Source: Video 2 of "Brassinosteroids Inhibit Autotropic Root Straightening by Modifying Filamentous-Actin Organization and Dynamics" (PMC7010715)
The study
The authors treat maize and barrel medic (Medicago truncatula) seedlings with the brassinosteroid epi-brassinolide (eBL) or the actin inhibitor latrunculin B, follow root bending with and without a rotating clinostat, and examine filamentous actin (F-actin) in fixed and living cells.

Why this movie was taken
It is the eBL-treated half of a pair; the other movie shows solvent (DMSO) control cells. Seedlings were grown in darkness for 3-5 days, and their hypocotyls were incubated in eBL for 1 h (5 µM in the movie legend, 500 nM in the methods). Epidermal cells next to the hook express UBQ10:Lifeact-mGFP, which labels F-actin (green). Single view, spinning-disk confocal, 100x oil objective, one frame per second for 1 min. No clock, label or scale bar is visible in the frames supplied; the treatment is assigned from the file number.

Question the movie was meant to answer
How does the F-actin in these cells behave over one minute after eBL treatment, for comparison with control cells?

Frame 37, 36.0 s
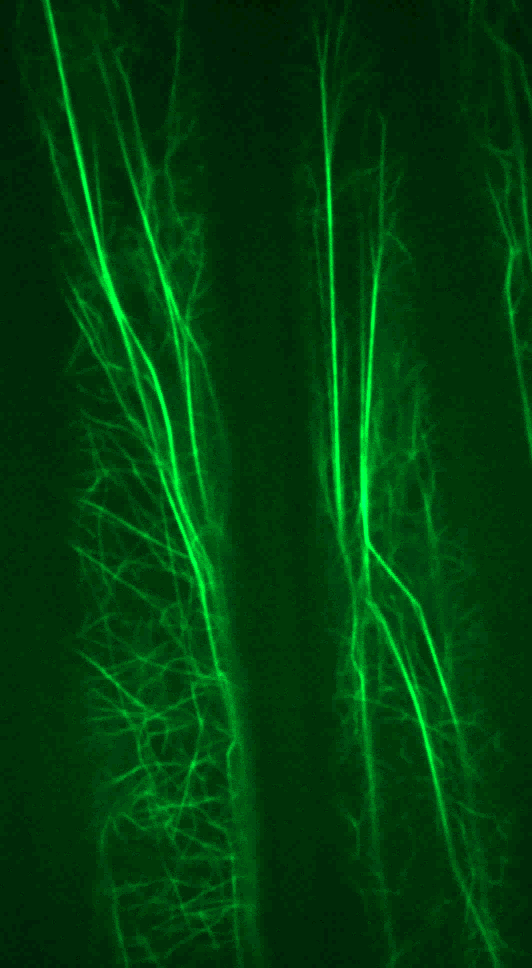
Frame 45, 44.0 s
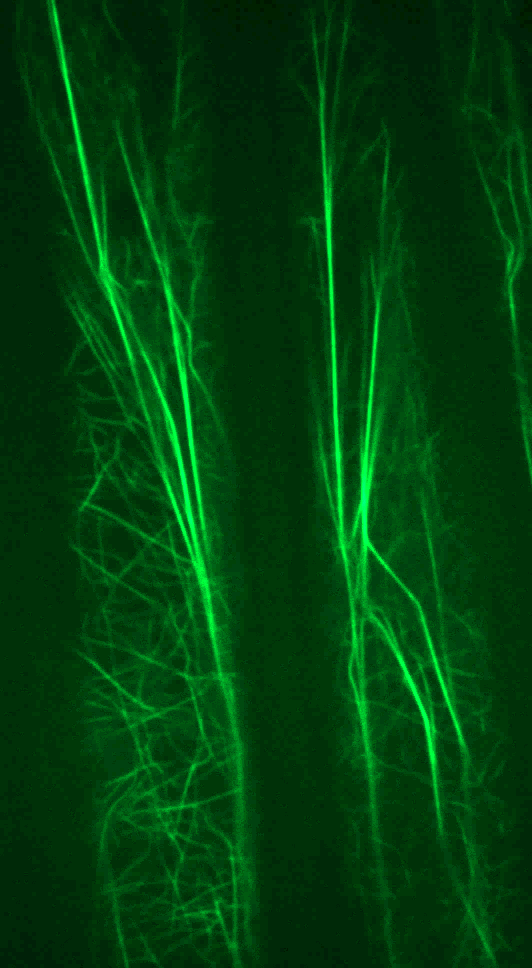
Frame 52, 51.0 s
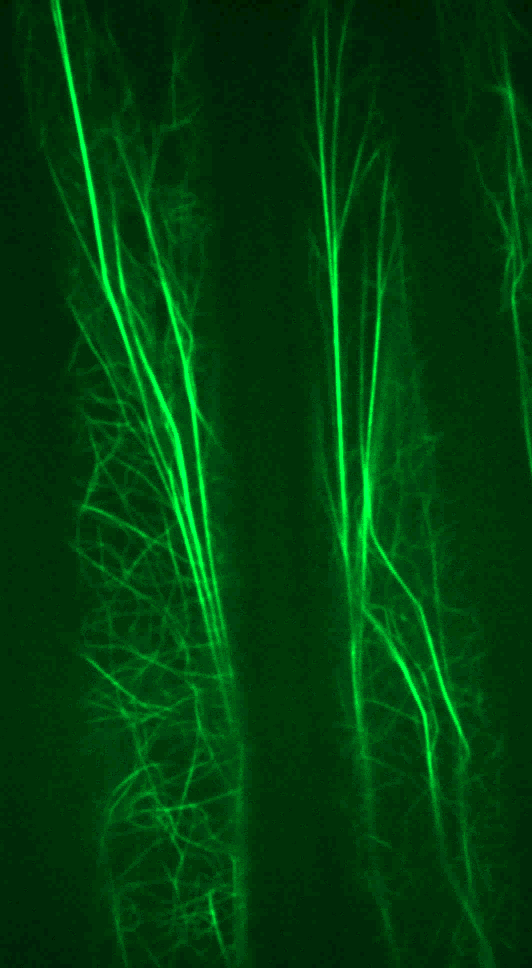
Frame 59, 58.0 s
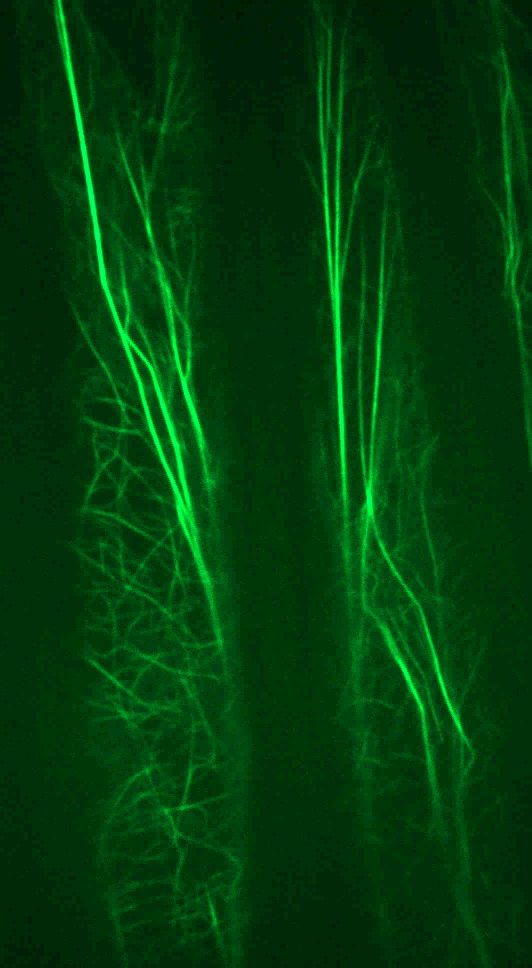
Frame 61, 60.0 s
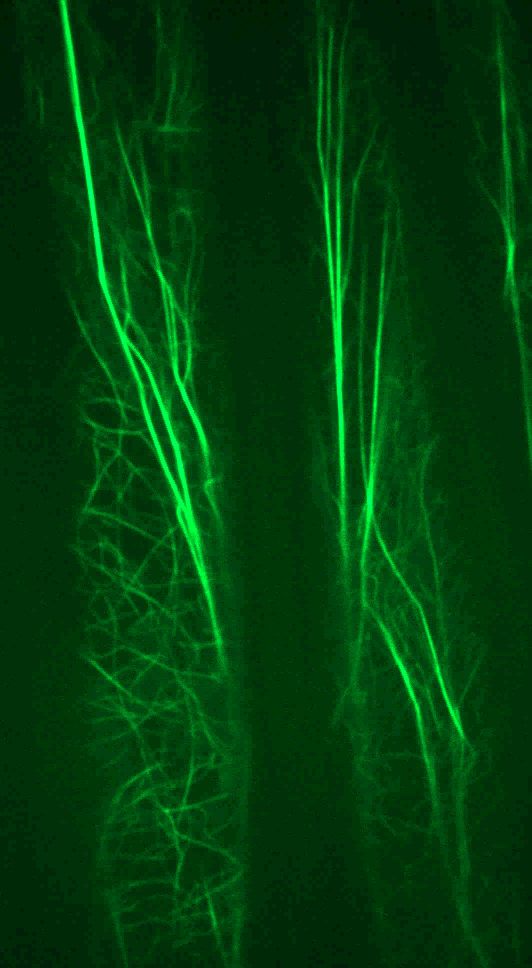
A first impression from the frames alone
A sharp actin corner that lasted about 45 s rounds off within a few seconds. Seen: the outer branch leaves the junction at a sharp corner at almost the same place until about 46 s. From about 48 s the corner becomes a smooth arc, and by 58-60 s the branch runs in a gentler line to the crossing of the cables. The second bend farther along the same branch stays. Inference: one attachment point was lost or moved while another held, or tension on one arm fell. This is a natural test of whether such bends are anchors, and the notes mention only the bend that persists.

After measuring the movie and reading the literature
A held actin cable bend lets go
In one plant cell, a sharp bend in an actin cable stayed almost still for at least 30 seconds, was lost from its place within 2-3 seconds, and the cable then straightened over about 10 seconds while a second bend further along stayed nearly in place.

Actin cables in plant epidermal cells often turn sharply, and still images cannot say whether such corners are anchors, crosslinks or overlaps. The tests that would decide are missing here: there is no z-stack, no membrane or organelle marker and no cutting. What follows is one event, in one of the two main cells of one movie.

The outer branch left a vertical trunk at a corner and turned again roughly 7 um further on. The corner is visible from the start, shifted about 6 px in the first 12 s, and then stayed within about 1 px from 15 to 42 s. The bend at that site then fell from 26 deg at 45 s to 1.5 deg at 48 s. Straightening began at about 46 s and took about 10 s. A gradual change over the whole period fits far worse. The far bend hardly moved: 413.2 px before, 413.4 px after, although its angle eased from 23 to 17 deg as the near arm rotated. This also argues against drift.

So the reader's description holds, with two corrections. Strict stillness lasted about 30 s rather than 45 s, and the corner did not only round off: the branch parted from the trunk and the split moved upward.

The cause is untested. A tensed cable unzipping from its neighbour after a hold failed is my best reading, at about even odds. It fits the movement to the inside of the bend and the straighter path. Several measurements do not help it. The cable moved at a nearly constant 1 px/s for several seconds rather than recoiling cleanly. The trunk shifted the same way, so both cables may have been carried together. The turn was as large at 3-14 s, without release, as just before it. Strands crossing at different depths, or loss of a membrane anchor, remain possible.

The solvent control does not repeat the event. Two corners examined there form and vanish, but as slack loops beside or across a cable. With one movie per treatment nothing can be said about the hormone.

The source paper reports only global dynamics, and its Figure 6 appears to show the other cell. The nearest paper I opened, a review of plant actin bundles, already lists zippering, unbundling and sliding; tension against adhesion is worked out for axons. What is new is one timed example. It would need many traced corners, with depth and membrane markers, to become a finding.

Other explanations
(a) Loss of a discrete membrane, ER or organelle anchor (reader's first option), ~15%. For: the corner hardly moved for 30 s and was lost in 2-3 s. Against: it lay on another cable and the split followed that cable. Untested.
(b) Projection: strands at different depths, the branch swinging past the trunk, ~15%. For: single plane, X-like crossing near (369,500) at 54-60 s. Against: before 46 s the bright cable visibly turns at the corner. Not excluded.
(c) Slow sideways transport by myosin, streaming or neighbouring cables, ~10%. For: near-constant speed and the trunk's rightward shift. Against: the branch straightens rather than bows. Organelles unlabelled.
(d) Turnover and replacement of the bent strand, ~5%. For: the arm dims from 230 to ~175, mostly gradually. Against: one continuous line in kymographs.
(e) Fall of tension on one arm (reader's second option), ~5%. Against: slack should lengthen or loop the path, as the control loops appear to do.
(f) Drift or focus: unlikely as main cause.

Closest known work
Nearest opened paper: PMC3426786 (passages), a review stating that plant actin bundles form by catch and zipper, buckle and are severed, and that bundling, unbundling and myosin-dependent sliding remodel the array. What is left as new: one timed trace of a held fork letting go while a bend further along stays.
PMC5478281 (passages): axon zippering and unzippering from adhesion against tension; geometry can trigger it. Same scheme, different structure, ~1 um/min.
PMC13280191 (passages): plant actin model citing catch-and-zipper bundling and myosin XI buckling; bundles not modelled.
PMC12127668 (passages): NET proteins link plant actin to membranes; anchors are plausible, no release described in those passages.

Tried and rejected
First trace followed the wrong branch early and cut across late frames; replaced by a trace anchored at the far bend. Maximum-turn statistic dropped after 50 s because the trace jumps to the trunk. Load threshold as trigger: not supported. My earlier statement that the control shows the same behaviour, and so excludes a hormone effect, is withdrawn: frame-by-frame panels show slack loops. The automated control tracing in a check was unreliable (it often picked other strands); only the steady rows of one corner are used. Searches found no timed bend release in plant actin; open-access subset only.

